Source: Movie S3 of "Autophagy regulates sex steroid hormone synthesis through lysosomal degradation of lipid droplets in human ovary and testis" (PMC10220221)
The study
The authors use cultured human granulosa cells and pieces of ovary and testis to test whether autophagy takes part in making sex steroid hormones, and compare cells from IVF patients with normal and with defective ovarian luteal function.

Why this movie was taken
It follows lipid inside living primary luteinized granulosa cells from patients of the defective luteal function group (ovulation triggered with a GnRH analogue rather than hCG); Movie S1 is the counterpart from patients with normal luteal function. No drug or hormone treatment in culture is stated for this movie. Live confocal imaging at 37 °C and 5% CO2: BODIPY (green) labels lipid, LysoTracker (red) labels lysosomes, and nuclei are blue (Hoechst 33342 in the methods, DAPI in the figure legend). Single panel, 61 frames, about 1 min apart, with the printed clock running from 0 to 1 h. Scale bar 25 µm.

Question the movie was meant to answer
Where are the BODIPY-labelled lipid and the lysosomes in these cells, and does their overlap change over the hour, and if so when and how much?

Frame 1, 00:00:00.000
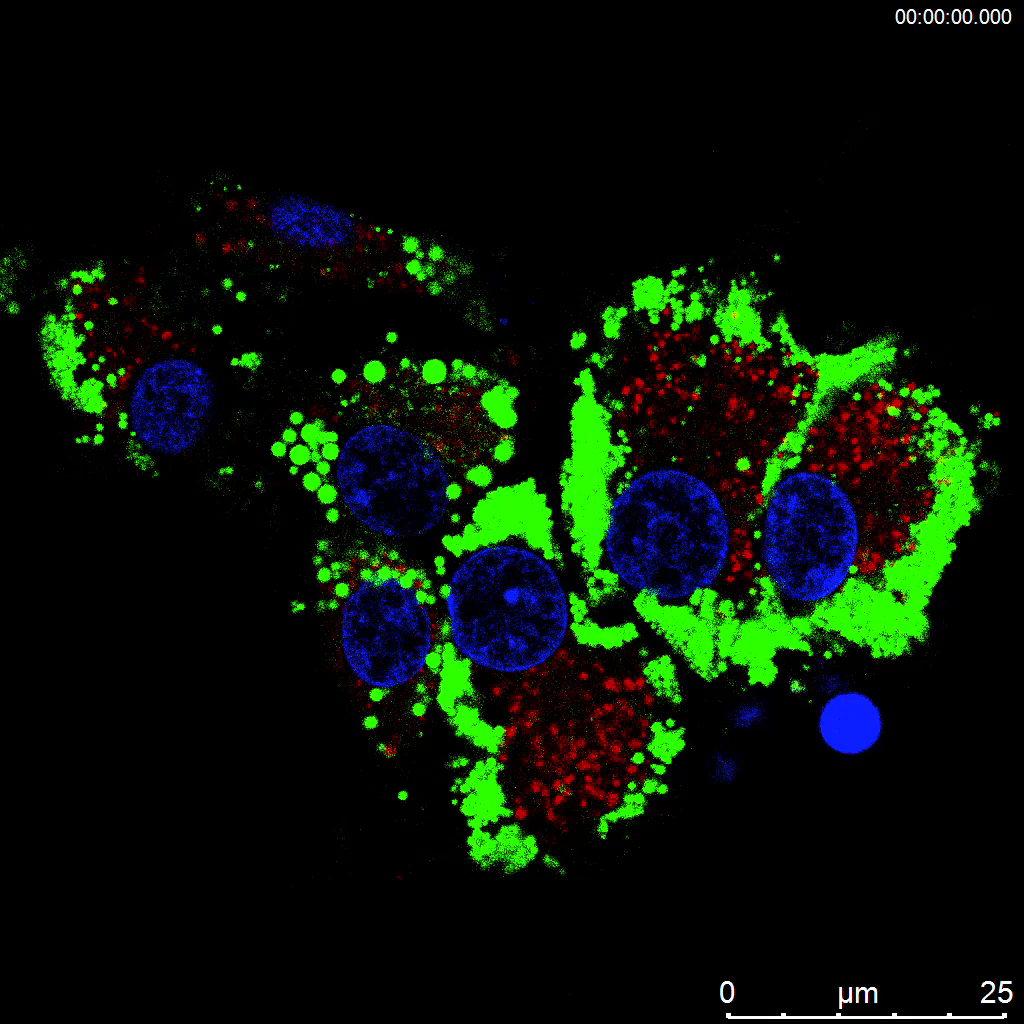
These luteinized granulosa cells make progesterone from cholesterol, some of which they can store as cholesteryl ester in lipid droplets; in cow luteal tissue the droplets hold mainly triglyceride and less ester [PMC7347867]. In steroidogenic cells generally, cytosolic lipases can release that cholesterol. So can lipophagy, in which autophagosomes deliver droplet lipid to lysosomes for acid lipase to digest. The freed cholesterol then goes to mitochondria, where side-chain cleavage begins steroid synthesis. The movie asks whether lipid reaches lysosomes in cells from patients with defective luteal function; BODIPY marks neutral lipid without separating cholesteryl ester from triglyceride, and LysoTracker marks acidic compartments.

At the start the two pools are largely separate. Three large cells hold heavy lipid stores, packed into near-continuous banks along their margins and against parts of their nuclei, while many lysosomes of roughly 1 µm crowd the cytoplasm inside. The smaller neighbours carry discrete droplets, up to about 2 µm, and fainter lysosomes, so the cells differ in storage and probably in acidic capacity. Overlap is limited to rare specks, mostly where lysosomes abut droplets, and contact alone cannot show delivery. Saturated BODIPY could also hide weak lysosomal signal within the banks. Seven nuclei look intact; the small, uniformly dense body beside the cluster is probably a pyknotic nucleus from a dead cell.

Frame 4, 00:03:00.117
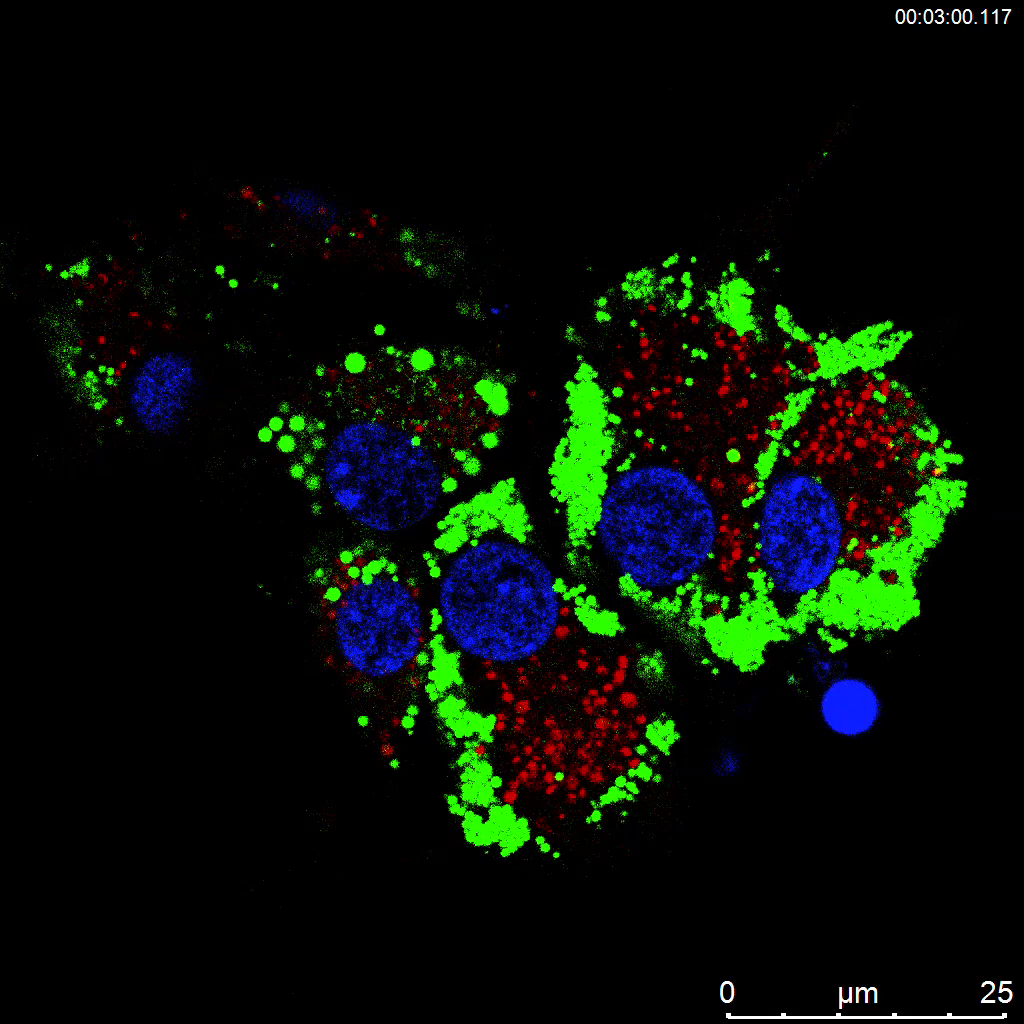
The cells keep lipid and lysosomes largely apart over these three minutes. Only about 5% of the LysoTracker-positive area carries clear BODIPY, roughly a third of the share found at sites 1.6 µm away, so lysosomes sit away from lipid. The three lipid-rich cells still hold their stores at the margins and their lysosomes inside, and an isolated droplet among the lysosomes of one large cell persists throughout. Specks at the outer edge of one large cell vary between frames, and another appears by 2–3 min along its border with its neighbour; brief contact or chance superposition explains them as well as lipid delivery does.

The banks now resolve into tightly packed small droplets, and a lysosome sits in a pocket within one of them, so the compartments can lie close together without merging. In-plane lipid area falls by about a quarter, but this is not evidence of lipolysis: the leftmost nucleus narrows from about 7 to 5 µm and the elongated cell's nearly leaves the plane, so the optical level has probably shifted. The large cells' nuclei meanwhile brighten by about half, probably because DNA dye is still entering. Lipid loss therefore cannot be judged from area here.

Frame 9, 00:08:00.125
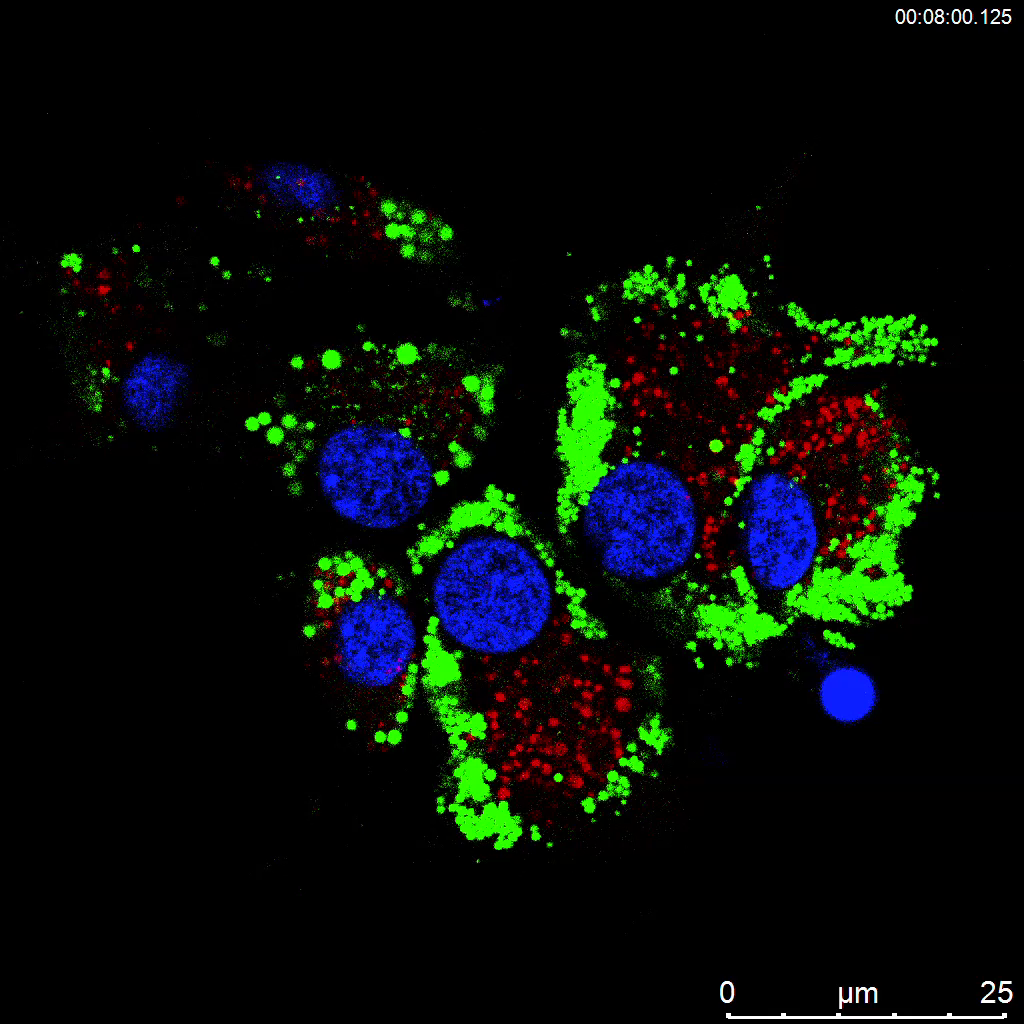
The cells still hold most of their BODIPY-labelled lipid apart from the lysosomes, and overlap stays near 4% of the LysoTracker area. One mixed speck, at the end of the droplet row bordering the two adjoining large cells, remains visible through 8 min, so some droplet-lysosome contacts probably last for minutes. It could be a droplet docked on a lysosome, an early step of delivery, or two structures at different depths. Other specks at the outer cell's margin come and go, while single droplets among the lysosomes of two large cells keep their size and stay unmerged.

The outer large cell's lysosomes now crowd toward one side, leaving a sparser centre, perhaps through microtubule-based transport, though a different optical slice would look similar. The banks open into individual droplets, but the elongated peripheral cell's droplets and nucleus come into view together, so focus is still shifting. That weakens the simple upward-shift explanation, and lipolysis remains unproven.

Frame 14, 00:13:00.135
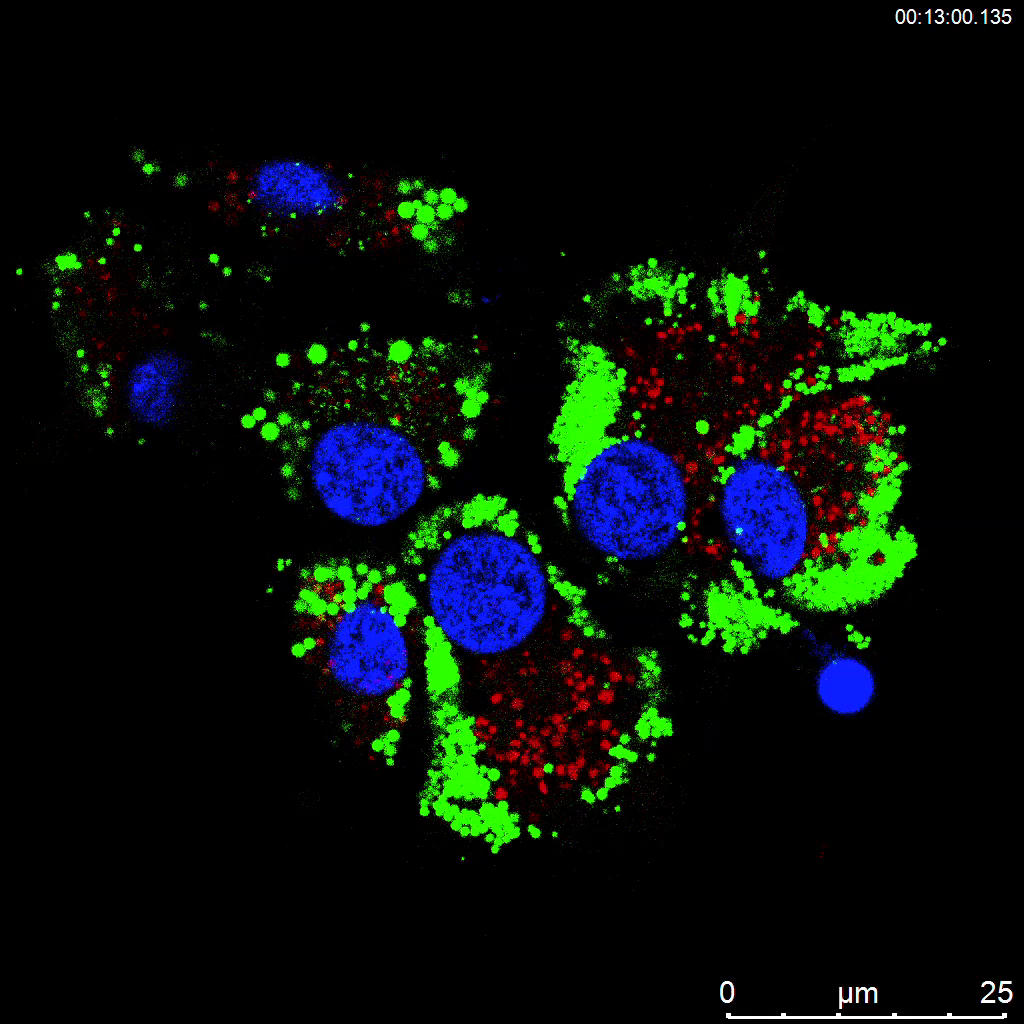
The granulosa cells still keep most lipid outside the lysosomes, but in the outer large cell the share of LysoTracker area carrying BODIPY climbs from about 5 to 12% between 8 and 13 min. Lipid is returning to the plane around those lysosomes at the same time, and sites beside them gain BODIPY as well, so intermingling explains this as readily as lipophagy. A few mixed specks also appear in the small cell beside the lower large cell, whose droplets and lysosomes have come into sharper view. In the outer cell the marginal bank fills in again around the pocketed lysosome, which neither spreads nor merges visibly. Dense lipid returning within minutes argues that the earlier opening was largely a change of plane or packing, not net lipolysis.

The two adjoining cells also shift: the nuclei move about 2 µm, the outer one tilting, and a lone droplet travels with its cell's nucleus, unchanged in size. That suggests whole-cell or bulk cytoplasmic movement, probably driven by cytoskeletal tension, with some stage drift. A tiny droplet over the outer nucleus persists from about 9 min, perhaps in a surface fold or just above it.

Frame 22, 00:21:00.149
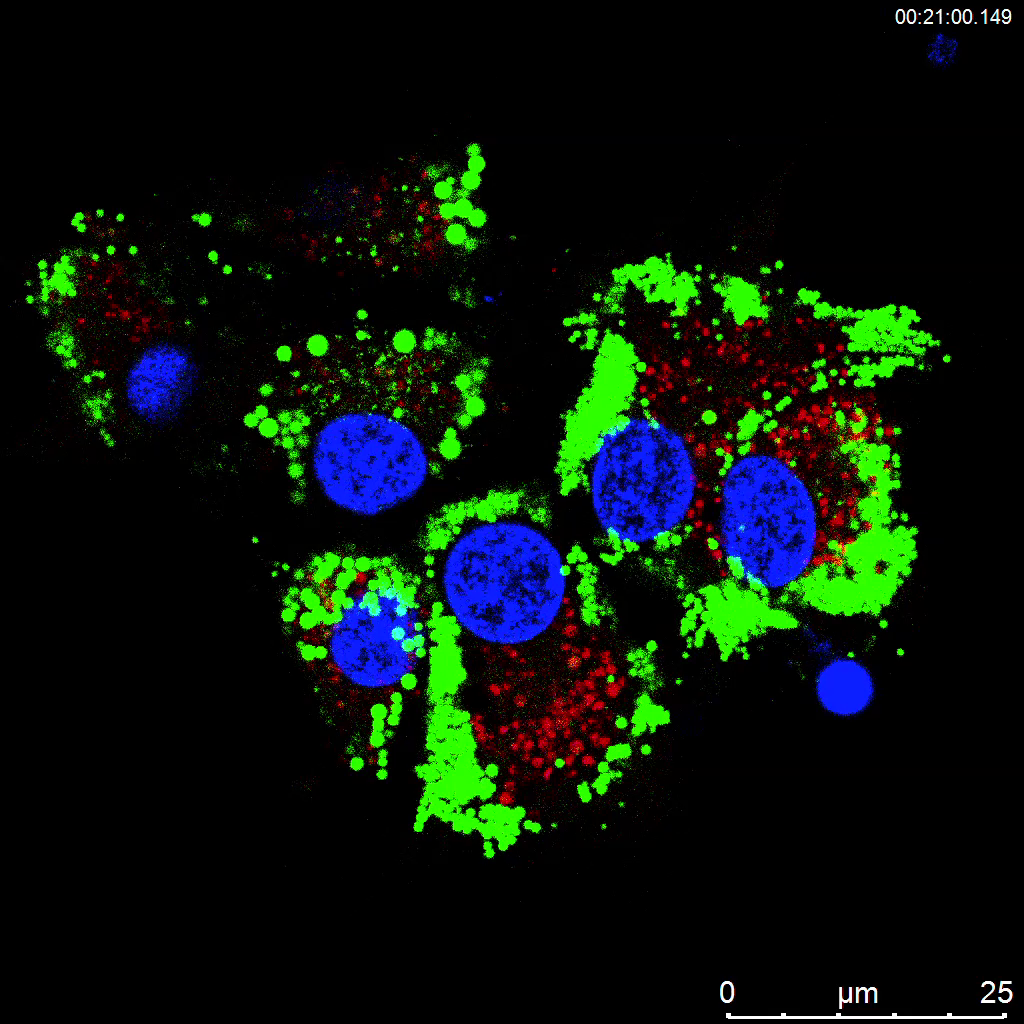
The outer large cell's lysosomes and lipid intermingle more over these eight minutes: BODIPY now covers about a quarter of its LysoTracker area by 21 min, up from about 12%, with mixed specks along the inner face of its bank. Lysosomes sent to fetch droplets would look like this, but BODIPY also rises at sites beside them, to about 36%, so the rise follows lipid coming in among the lysosomes rather than selective loading. Elsewhere the pools stay mostly separate. In the elongated peripheral cell, small droplets and lysosomes intermingle and a few mixed specks appear; limited lipophagy is possible there, but so is superposition.

The inner and lower large cells' nuclei shift about 2 µm, the inner one narrowing as its bank leans with it, and the lone droplet again follows, unmerged. Cytoskeletal tension probably drives this. Droplets now overlie nuclear edges, most clearly in the small cell, probably just above or below the nucleus rather than inside it.

The elongated cell's nucleus fades over about 16–21 min while its droplets stay sharp and the neighbouring peripheral nucleus enlarges. Tilting or movement in depth explains this better than death. The pocketed lysosome remains unmerged, so proximity alone does not produce visible fusion.

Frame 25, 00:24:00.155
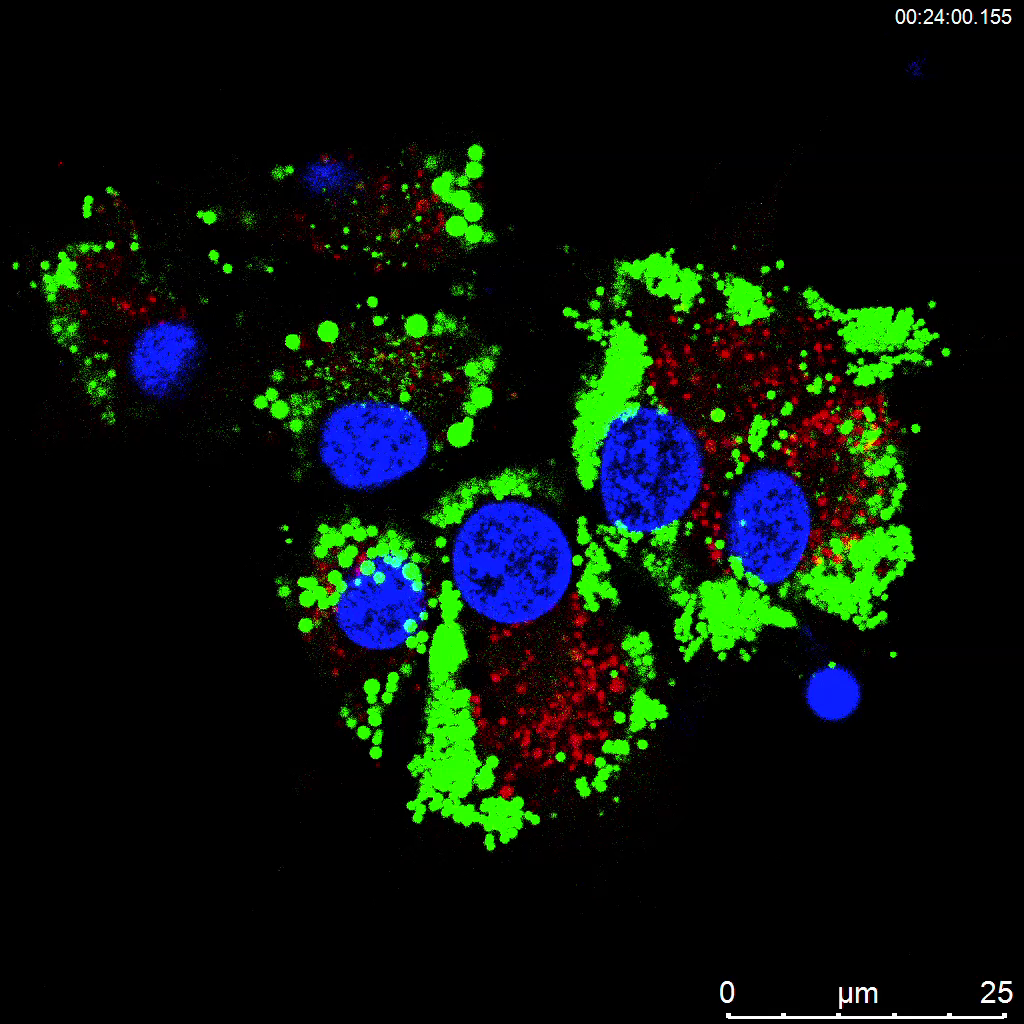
The outer large cell's local overlap levels off rather than building: BODIPY covers about 21–26% of its LysoTracker area from 21 to 24 min, with mixed specks where its thinning bank meets crowded lysosomes. Lipid delivery is possible, but this cell's nuclear profile shrinks from about 12 to 10 µm as the bank opens, so a new plane through intermingled droplets and lysosomes could explain the specks. The pocketed lysosome still sits in its gap in the bank, dimmer but unmerged.

Better lipophagy candidates are two mixed specks that persist across these minutes, one among the lower large cell's lysosomes and one in the elongated cell. Lysosomal BODIPY would fit, though a tiny attached droplet would look the same. Elsewhere the pools stay separate.

The left-hand cells' nuclei move about 2–3 µm, while the lower cell's far droplet bank moves less than 1 µm and the dead body drifts the other way. Uneven motion argues for cell contraction or nuclear repositioning, not stage drift alone. The elongated cell's nucleus returns by 23–24 min, confirming that its fading was movement in depth rather than death.

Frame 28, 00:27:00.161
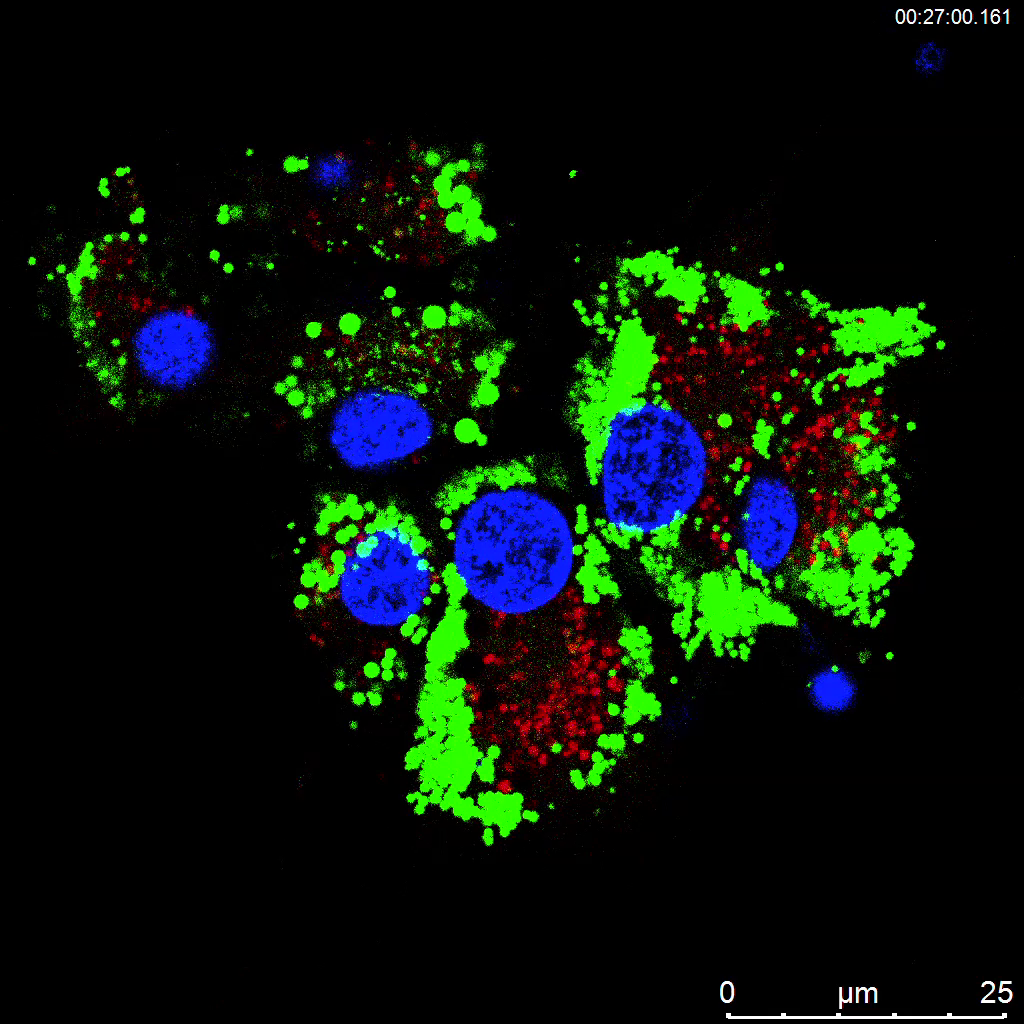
The local overlap in the outer large cell does not build: it stays near 20–23% of the LysoTracker area to 27 min. Its nuclear profile narrows further, from about 7 to 5 µm, and the dead body beside it shrinks too, while the inner and lower nuclei keep their size. The imaged level probably now cuts the outer cell nearer a nuclear cap, so its looser bank cannot be read as lipid digestion. From about 25–26 min a loose clump of droplets also comes into view outside the inner cell's main bank.

The lower large cell's mixed speck remains recognisable and travels about 1 µm with the nucleus and surrounding lysosomes. That makes chance alignment less likely, but a droplet tethered to a lysosome would behave the same way. The elongated cell's mixed speck also persists.

The small neighbouring cell moves its nucleus about 2 µm toward the cell above, whose own nucleus shifts about 1.5 µm the same way, and its rear string of droplets gathers into a clump. Neighbours moving together suggests a shared pull, probably actomyosin-driven, as well as contraction of the small cell, whose droplets stay mostly separate.

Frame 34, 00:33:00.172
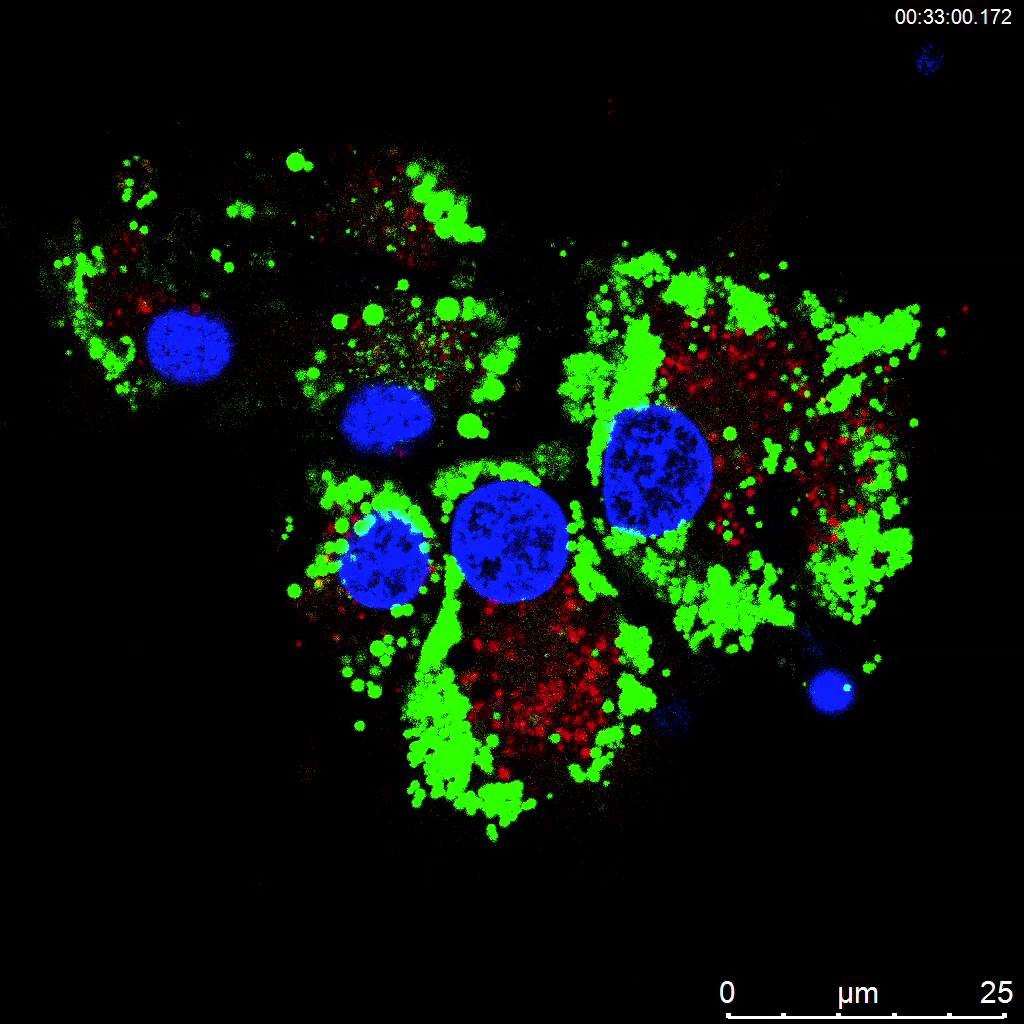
The granulosa cells' main change by 33 min is movement in depth, with overlap little changed. The outer large cell's nucleus shrinks steadily and has left the plane by about 31 min, leaving a gap. Its LysoTracker-positive area halves over the same minutes while the share carrying BODIPY stays near 20%. No condensed or fragmented nuclear stage appears, so cell and lysosomes probably slid partly out of the slice, although lysosomes losing acidity would also dim. The elongated cell's nucleus vanishes too and the profile of the nucleus above the small cell shrinks, while the inner and leftmost nuclei widen, so the cells are not shifting in depth together.

The small cell's nucleus moves roughly another 1.5 µm, again in step with the one above it, which shifts just over 1 µm. Mixed specks now lie along the small cell's outer droplet margin, making limited lipophagy possible, but its moving contents could also superimpose. The lower large cell's candidate speck can be followed to about 31 min and then not with confidence, which leaves digestion, detachment and loss from the plane all open. Its lysosomes otherwise remain distinct from the lipid banks.

